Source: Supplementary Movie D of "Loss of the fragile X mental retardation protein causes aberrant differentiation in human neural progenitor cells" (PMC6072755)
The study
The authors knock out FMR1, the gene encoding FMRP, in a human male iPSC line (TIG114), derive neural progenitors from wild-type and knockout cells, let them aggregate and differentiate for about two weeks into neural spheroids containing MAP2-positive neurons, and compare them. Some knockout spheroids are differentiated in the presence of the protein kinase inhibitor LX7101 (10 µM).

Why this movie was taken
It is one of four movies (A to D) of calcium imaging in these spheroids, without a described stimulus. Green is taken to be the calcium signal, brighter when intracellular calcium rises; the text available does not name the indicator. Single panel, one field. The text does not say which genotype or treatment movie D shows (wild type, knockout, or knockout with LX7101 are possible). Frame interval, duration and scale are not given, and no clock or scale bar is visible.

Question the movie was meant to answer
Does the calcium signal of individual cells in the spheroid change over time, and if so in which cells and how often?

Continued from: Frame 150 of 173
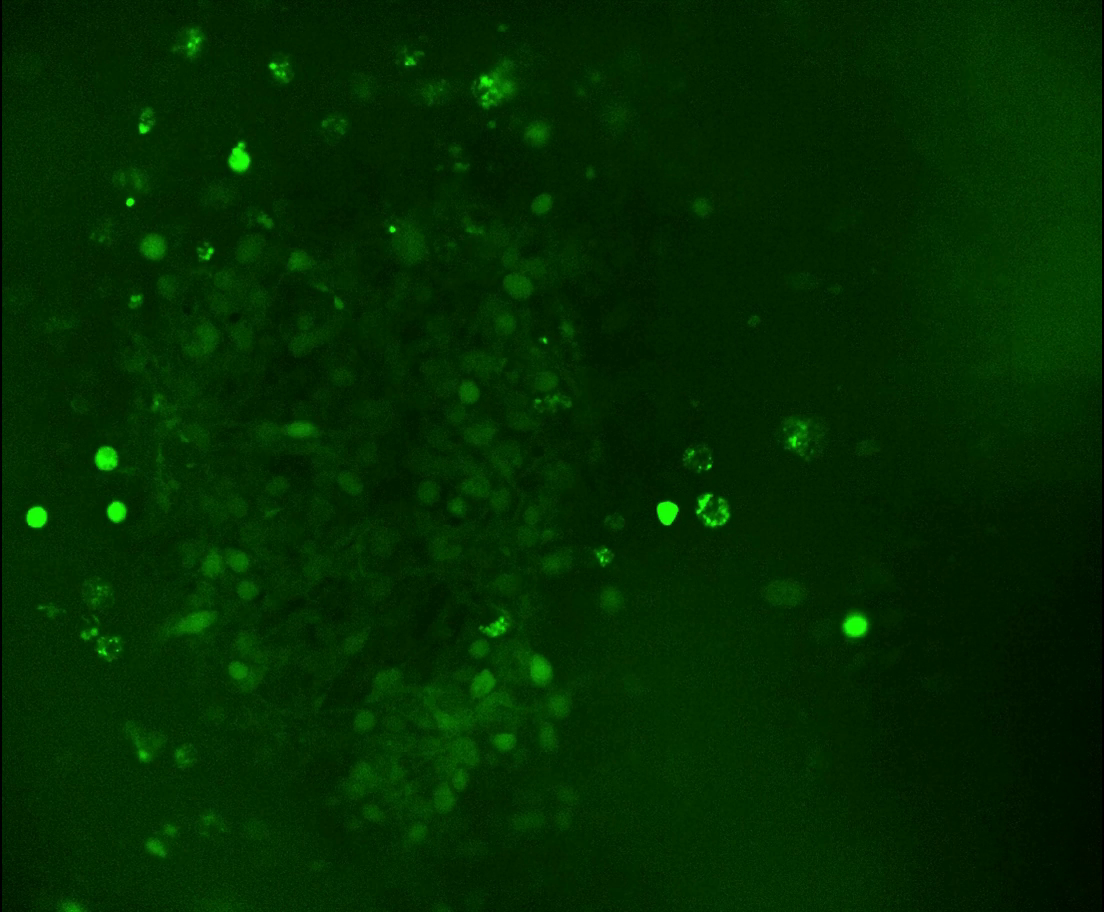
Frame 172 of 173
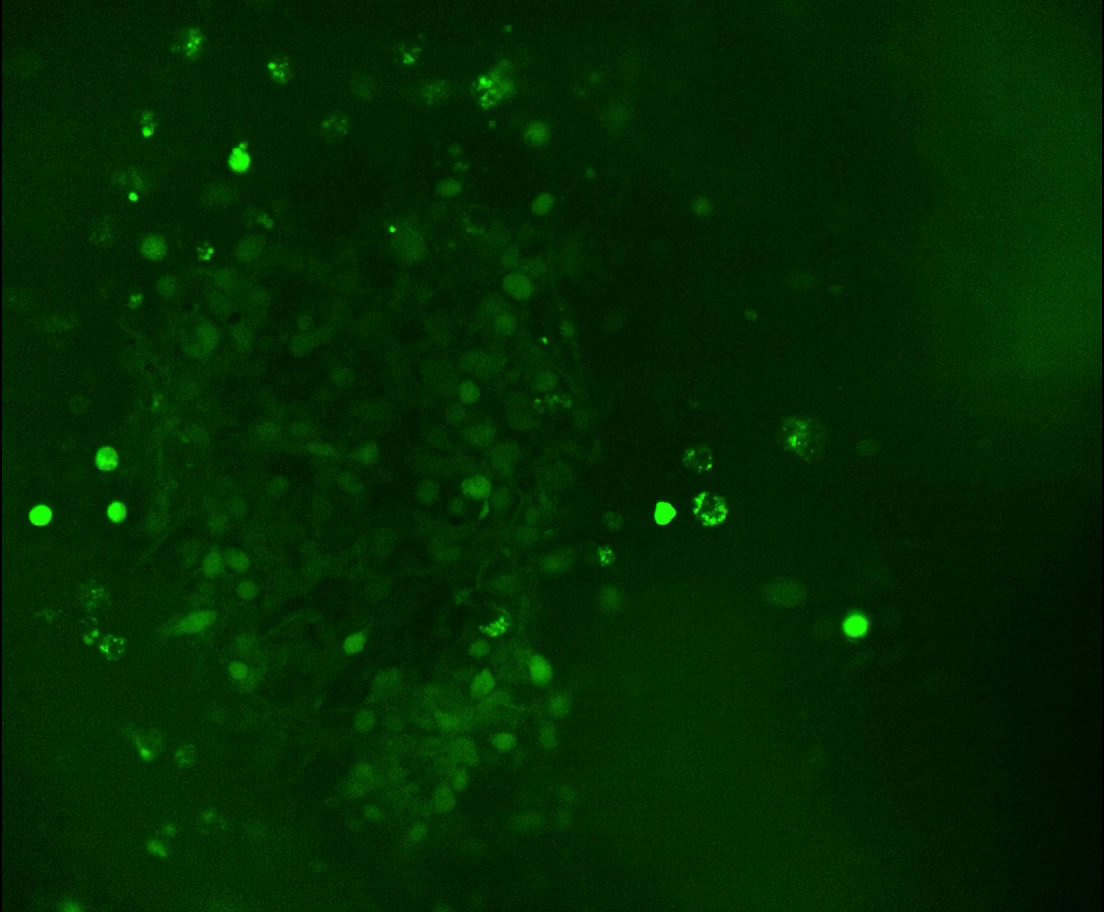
Spontaneous, cell-by-cell calcium activity persists to the end of the movie, with a weak hint of local coupling. An oval cell jumps at frame 164 and fades by 168, while its immediate neighbour becomes bright at 167 and is declining by 172. Gap junctions, a synapse or shared input could produce this order, but the neighbour had already fired alone at 137, so chance remains likely, and the signal does not spread as a wave. The branched arbor and a small branched structure nearby also light up at 167, consistent with depolarised neurites.

The tapering-process cell keeps its spacing, at 153, 161 and 170 to 172, but its events are now only about an eighth of their first size. Other cells still give large rises, so dye bleaching across the field does not explain this; falling calcium entry or dye loss from that cell could. The wedge-shaped cell fires at 151, 157 and 164 and then stays low. The teardrop-shaped cell peaks at 153, 160 and 171 with lows between, and the spindle-shaped cell clears by 157 and fires again at 161. The star-shaped cell and its small round partner stay silent. Most cells, including the edge group, stay nearly steady. A subset of excitable cells therefore fires repeatedly, several of them rhythmically; without a comparison, this says nothing about FMRP or LX7101.

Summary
The spheroid contains a subset of excitable cells that raise calcium spontaneously, among many that stay quiet. Cells with processes, probably young neurons, light up soma and neurite and then dim. Depolarisation opening voltage-gated calcium channels, followed by pumping, would explain this, though store release is possible. The tapering-process cell is the best example: about 19 events from frame 4 to 171, roughly every 9 frames throughout, with its soma rising slightly before its process. Its events shrink to about an eighth of their first size, more than bleaching explains. A wedge-shaped cell fires from frame 10 to 164, in step with it for seven events (56 to 107), and quickens from about 10 to 5 to 8 frames. A cell with a curved process fires at 33, 67, 100 and 134, neurite first. Some round cells burst every six to eight frames, one of them in bouts with long silences. Most events lose half their rise within about 5 frames; one oval cell that rises at 80 needs about 37. A few edge-group cells give small rises, but no wave or network burst appears: at most 8 of 30 followed cells and neurites were active at once. Bright spheres and fragments, probably dying cells, do not show comparable repeated transients.

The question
The movie answers this largely. Calcium clearly changes over time in individual cells, mostly asynchronously. About thirty cells or neurites fire, roughly one in six of the cell bodies that could be separated; this count is rough. Rates range from one event in the movie (several oval and round cells), through four (curved-process cell, branched arbor), to about 19 (tapering-process and wedge-shaped cells). The tapering-process cell's gaps are mostly 7 to 10 frames (mean about 9). About a third of the file's frames repeat the one before, so times are good to a frame or two, and no rate per second can be given because the frame interval is unknown. Genotype and treatment remain unknown.

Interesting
1. The fragmented bodies lose signal faster than intact cells from frame 1 to 172, to roughly a quarter against about half, leaving puncta, while several smooth spheres hold theirs. Dying cells may be leaking indicator while some compartments retain it; bleaching accounts for the general fall, and saturation hides early loss. Confidence is moderate. Annexin V, a membrane-impermeant dye and a calcium-insensitive reference dye would test this.

2. Single cells keep their own rhythms: about 9 frames in the tapering cell and 34 in the curved-process cell. This could be intrinsic pacemaking or rhythmic input; whether developing neocortical neurons have pacemaker properties that drive network activity was described as unsettled in a 2016 review (PMC4877528). The rhythms are secure for the tapering cell and rest on only four events for the other; the cause is open. Blocking synapses, then sodium, calcium or HCN channels, and depleting stores during faster imaging would test it.

3. A star-shaped cell's process reaches a small round cell, and 10 of the round cell's 12 peaks fall within one distinct image of a peak in the star cell, against about 4 in 10 expected from shifted timing. Either may lead, and the star cell also fires alone. A gap junction, a synapse or shared input could explain this. Confidence is moderate. The tapering and wedge cells in step from 56 to 107, and two neighbouring oval cells at 164 and 167, are weaker cases. Gap-junction or synaptic blockers, or paired recording, would test it.

